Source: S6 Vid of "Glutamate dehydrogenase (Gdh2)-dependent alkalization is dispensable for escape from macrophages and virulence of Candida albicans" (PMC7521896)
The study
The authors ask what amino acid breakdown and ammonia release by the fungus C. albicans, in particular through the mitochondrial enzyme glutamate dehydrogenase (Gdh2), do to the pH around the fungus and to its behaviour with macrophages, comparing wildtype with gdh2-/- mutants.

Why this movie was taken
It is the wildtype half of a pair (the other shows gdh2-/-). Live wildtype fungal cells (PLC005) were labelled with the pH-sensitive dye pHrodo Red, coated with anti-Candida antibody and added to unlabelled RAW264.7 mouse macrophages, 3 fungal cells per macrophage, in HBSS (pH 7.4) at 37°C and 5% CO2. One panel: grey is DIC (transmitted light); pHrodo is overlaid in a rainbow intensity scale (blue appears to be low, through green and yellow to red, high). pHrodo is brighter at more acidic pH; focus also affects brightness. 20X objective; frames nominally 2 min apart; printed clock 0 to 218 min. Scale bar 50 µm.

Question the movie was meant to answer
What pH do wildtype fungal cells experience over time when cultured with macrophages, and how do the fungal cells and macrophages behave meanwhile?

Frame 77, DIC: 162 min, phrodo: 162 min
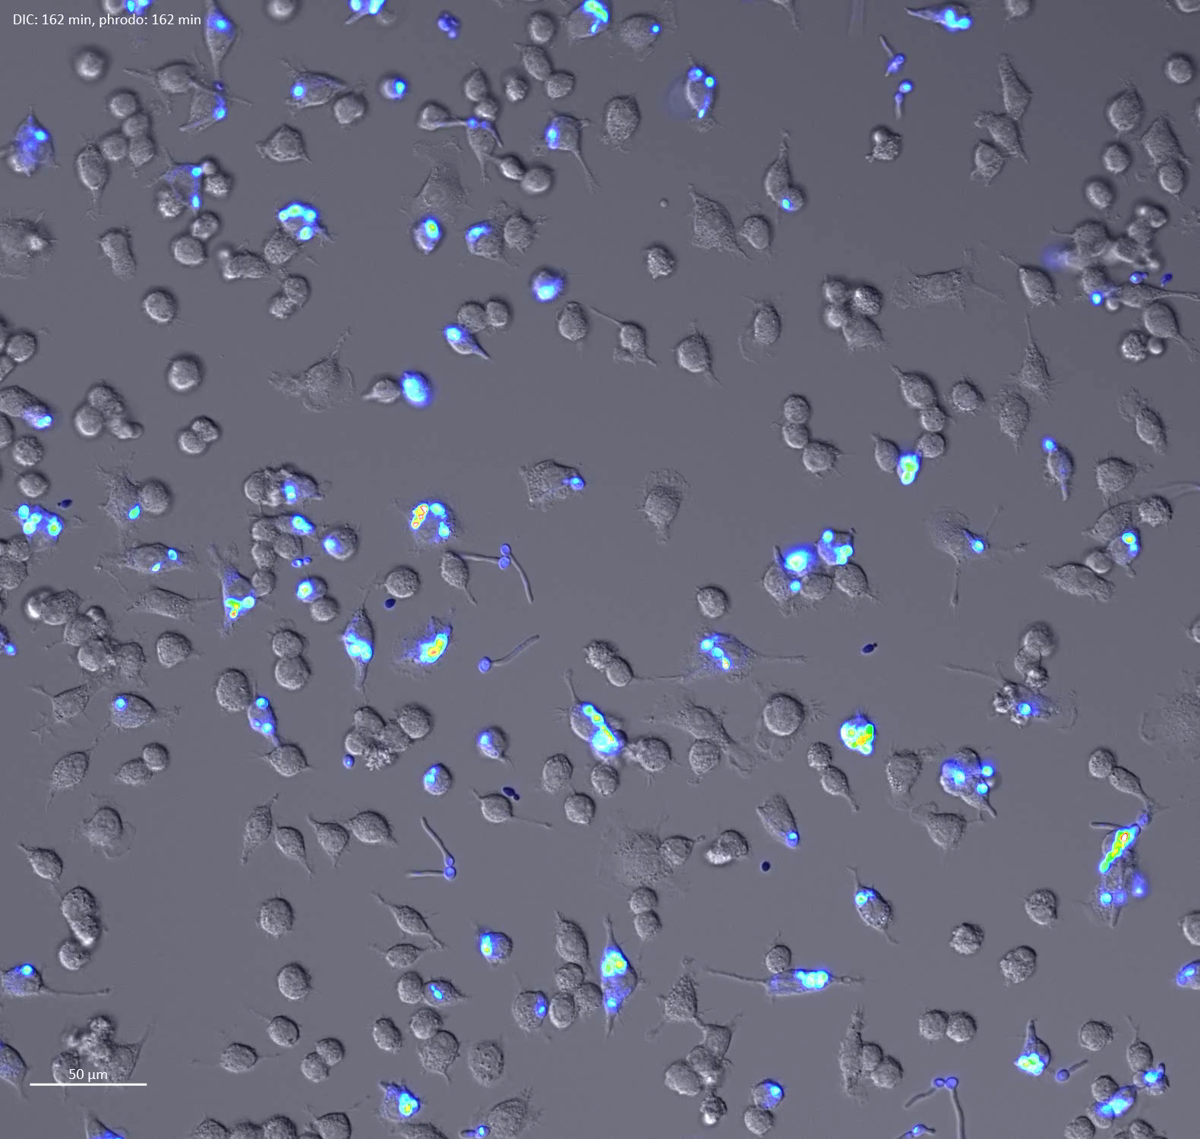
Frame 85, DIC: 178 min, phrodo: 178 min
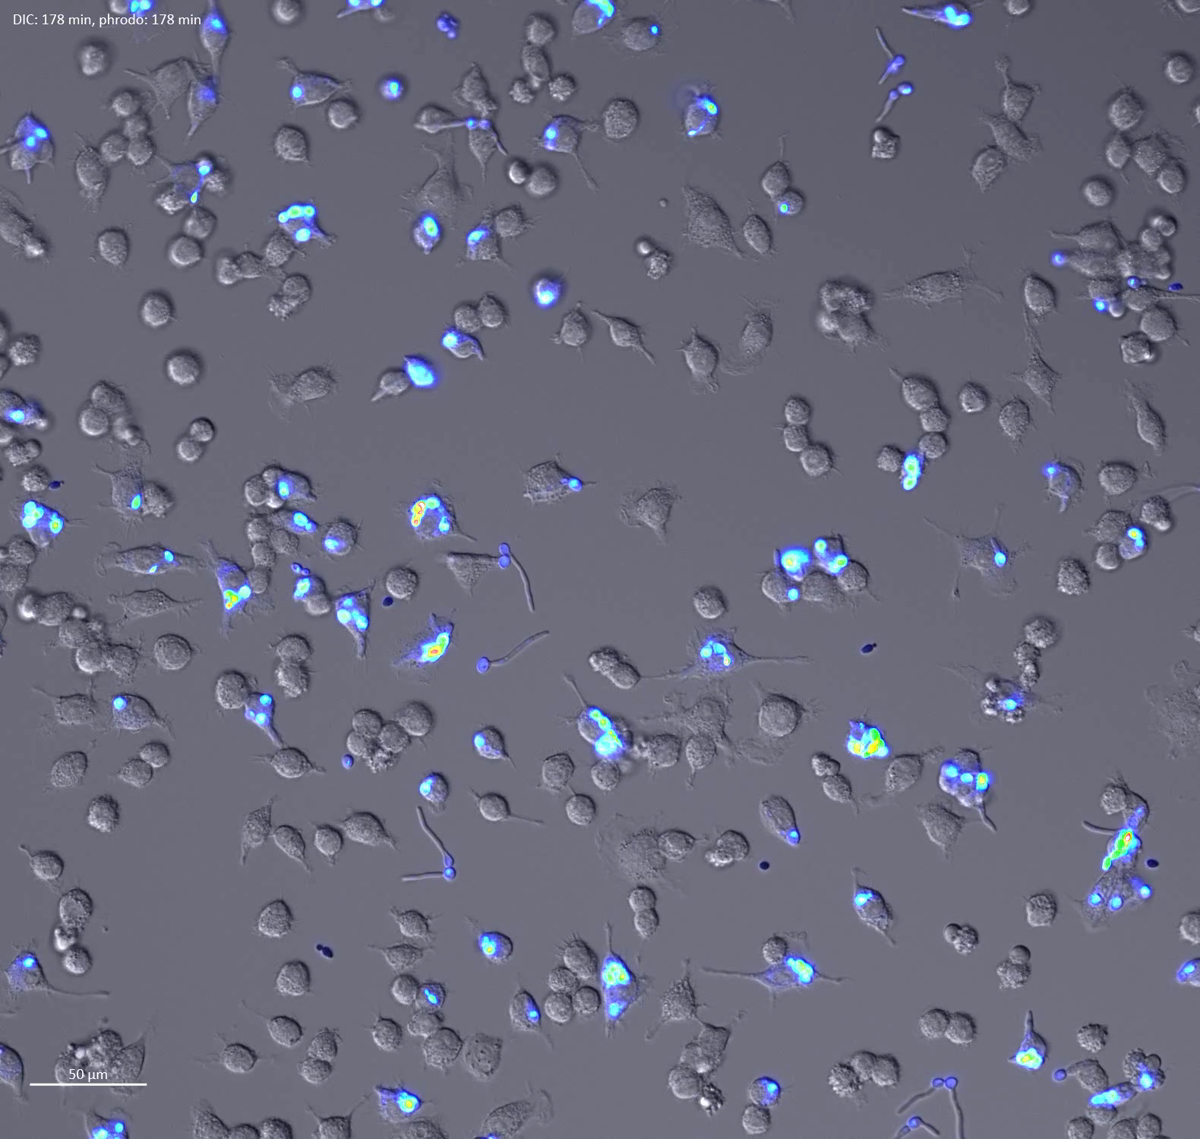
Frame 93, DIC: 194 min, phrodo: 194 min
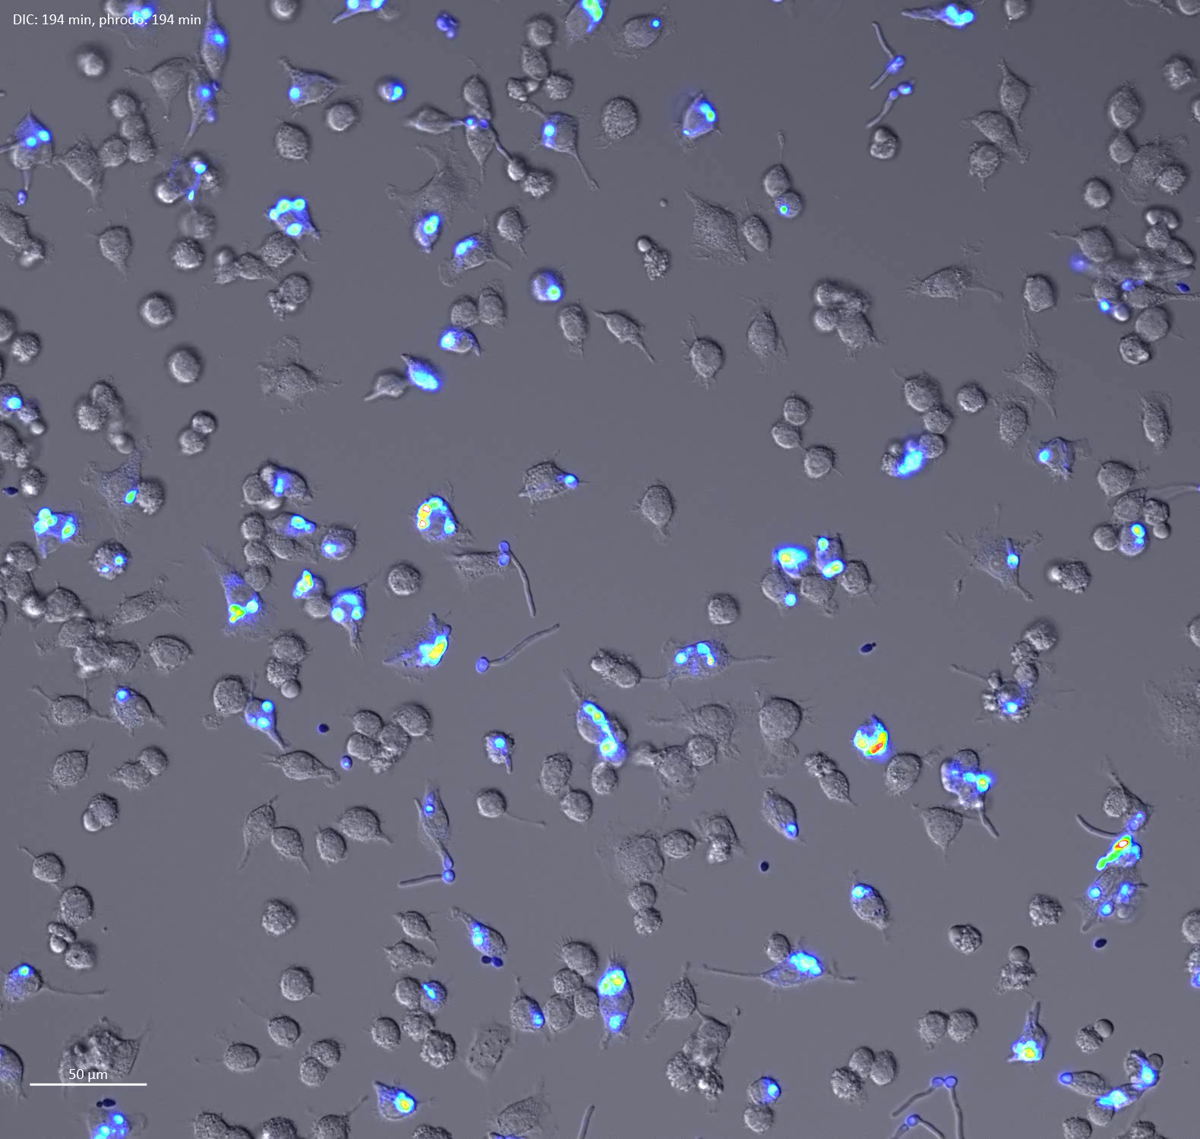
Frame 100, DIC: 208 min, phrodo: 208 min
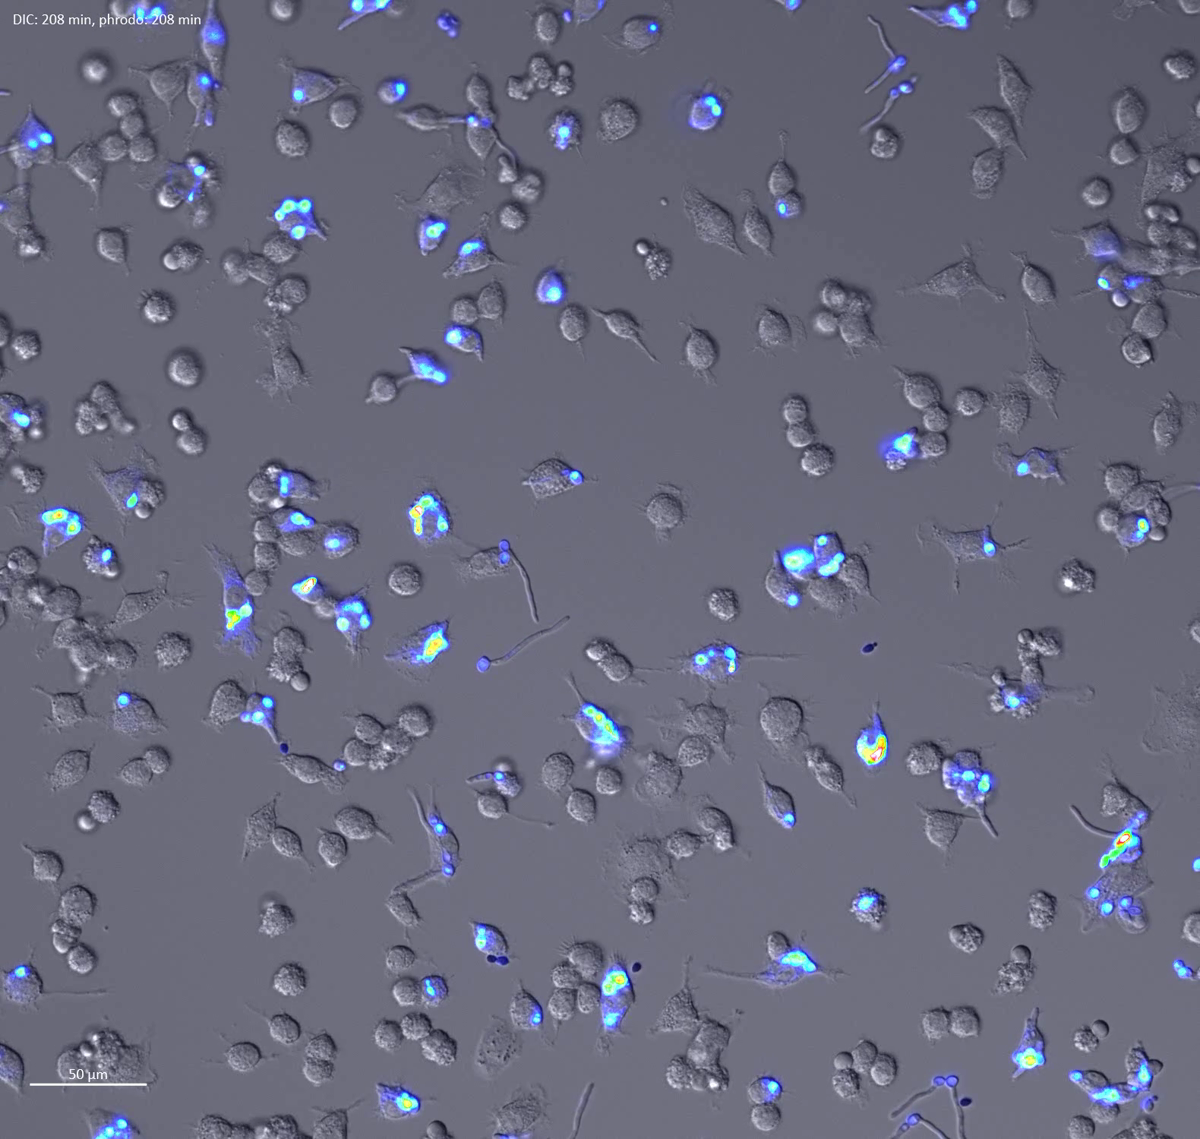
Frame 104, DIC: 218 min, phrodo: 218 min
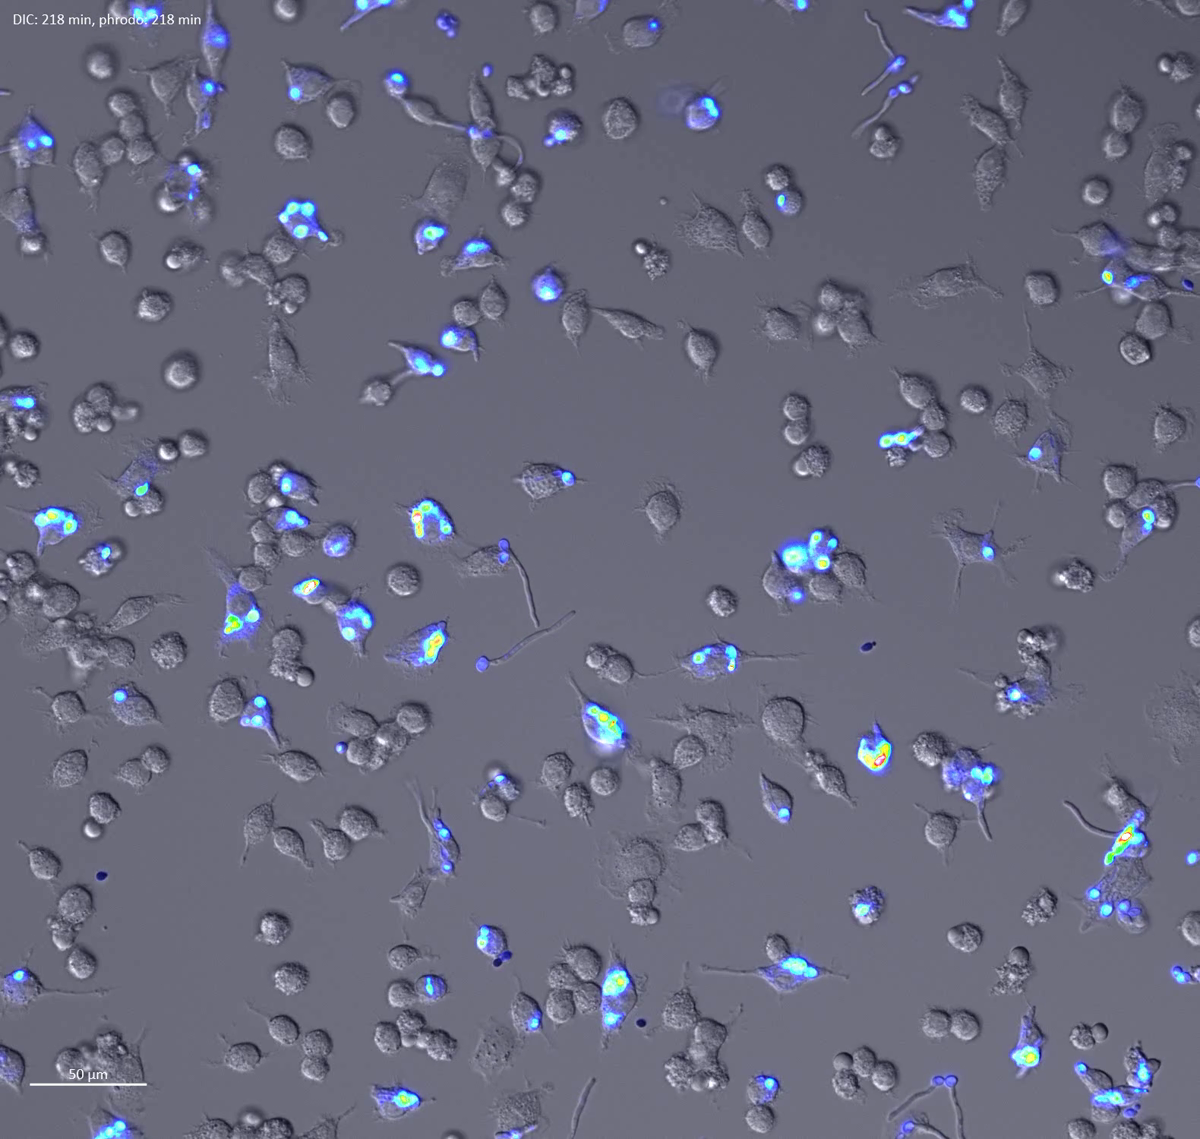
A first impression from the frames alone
A second probable hyphal escape, from a group whose yeast are still acid. A smooth, blunt, slightly curved process of even width projects from the lower edge of this group by about 168-174 min and persists to 218 min, while yeast in the group remain strongly pHrodo-positive. The notes record a germinated pair swallowed here and a tube tip last seen at about 112 min, but not this later projection. It may be the same fungus re-emerging after growing inside. If so, the small knobbly macrophage at left is not the only case in which filamentation and escape occur without prior loss of acidity at the mother cell. That the process is fungal is inference from its shape; a retraction tail of the macrophage is the main alternative.

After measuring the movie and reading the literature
Half-swallowed fungal filament re-emerges beside acid yeast
The rod poking out of this one macrophage cluster is a fungal filament, probably one that had sprouted before its cell was swallowed, stayed partly sticking out and later showed again, while swallowed yeast next to it still looked acid.

First, what could not be tested: continuity of the tube through about twelve frames, the identity of its mother yeast, and whether macrophage membrane covers it. This is one event in one wildtype movie.

The observation holds. From about frame 75 (160 min) to the end, a smooth, blunt rod projects from the lower edge of the macrophage group. It is fungal: width is 1.9-2.15 um in 7 of 7 frames measured, like two free hyphae, and it lengthens. The yeast nearest its base is pHrodo-bright in 32 of 32 frames, above the highest value of two free-hypha mothers, though overlap of two yeast inflates values from frame 83.

The interpretation is only partly supported. Earlier, a labelled pair lay outside the macrophages and one yeast had a germ tube by frames 22-33. The pair was drawn in at frames 34-38, but the tube kept projecting until frame 54 and then lay along a second macrophage. So the likelier account is a filament made before uptake, incompletely engulfed, and uncovered again when the cells rearranged. A second hypha made inside and breaking out is not excluded.

Acidity: the tube-bearing yeast rose from an index of 0.02-0.03 to 0.21-0.27 at uptake while its tube still projected. The tube was blue-tinted then and hardly tinted later; other structures equally far from the bright yeast were not tinted, and an enclosed hypha in S12 is tinted. I infer an early membrane sleeve and later exposure. Against this, free hyphae have tinted spots up to 16, one frame (51) shows weak tint, and close to the yeast the tube does not stand out. The colour scale is ordinal, and the dye changes only about twofold between pH 8 and 4.

In S7 (gdh2-/-) one macrophage clearly took up a fungus germinated outside and has bright yeast with projecting hyphae; 1 of 5 movies opened.

The source paper states that hyphae grow in acid phagosomes up to lysis and plots one such cell, but I found no mention of pre-germinated, partly engulfed cells. That is a caution for reading such movies as escape. Bain 2012 filmed nearly this sequence. Maxson 2018 found partly engulfed hyphae in non-acid, proton-leaky phagosomes, so a lasting acid yeast end would be new, but this untraced cell cannot establish it. A membrane marker and a seal test would.

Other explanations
(1) A different hypha formed wholly inside the group from another yeast and then breaking out (the first reader's escape): not excluded, because identity is lost at f61-72; about 25%.
(2) Macrophage retraction tail: against it, constant 2 um width, blunt tip, lengthening; about 3%.
(3) Fungus outside or under the cells with a dim mother: none seen at the base; about 2%.
(4) Brightness from focus or overlap rather than pH: the paper itself marks focus changes in Fig 6B, the calibration spans only about twofold from pH 8 to 4 (S7 Fig), and the f82-83 jump is partly overlap. The step at uptake (0.02-0.03 to 0.21-0.27) fits acidification but is one cell.
(5) Tube tint from light scattered by the bright mother: made less likely by the 14-18 px comparison, but light guided along the hypha remains possible, and the late tube is farther from its yeast, so early and late tint are not matched for distance.

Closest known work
Nearest: PMC3430864 (opened), Bain 2012: a yeast engulfed with its hypha left exposed, hypha engulfed by a second macrophage, membrane then retracts without lysis. Same sequence in outline; left as new here is only the pHrodo brightness of yeast during it, in one event.
PMC5897098 (opened), Maxson 2018: partly internalised hyphae sit in unsealed phagosomes that do not concentrate an acidotropic dye. Differs: yeast beside the protruding hypha look acid here.
PMC6134096 (opened), Westman 2018: hyphae start in acid phagosomes; alkalinisation from about 3 h with hyphae about 25 um. Differs: no dimming seen here by 218 min.
PMC4324242 (opened): uptake of yeast already bearing small germ tubes; acidotropic dye around enclosed hyphae; tips distending the outer membrane.
PMC7521896 (opened) is the source.

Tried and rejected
Tip tracking locked on the neighbour's strand at f73-74, so growth is quoted from f75. Following the mother by peak brightness through f57-72 failed because yeast merge and regroup. The late tip plateau (f94-104) is not claimed as a growth stop: the group moves and the reference yeast switches. My first draft said at least two S7 macrophages showed the pattern; on rechecking a check only one is clear. A macrophage membrane test, phagosome-seal test and calibrated pH cannot be run on this overlay.

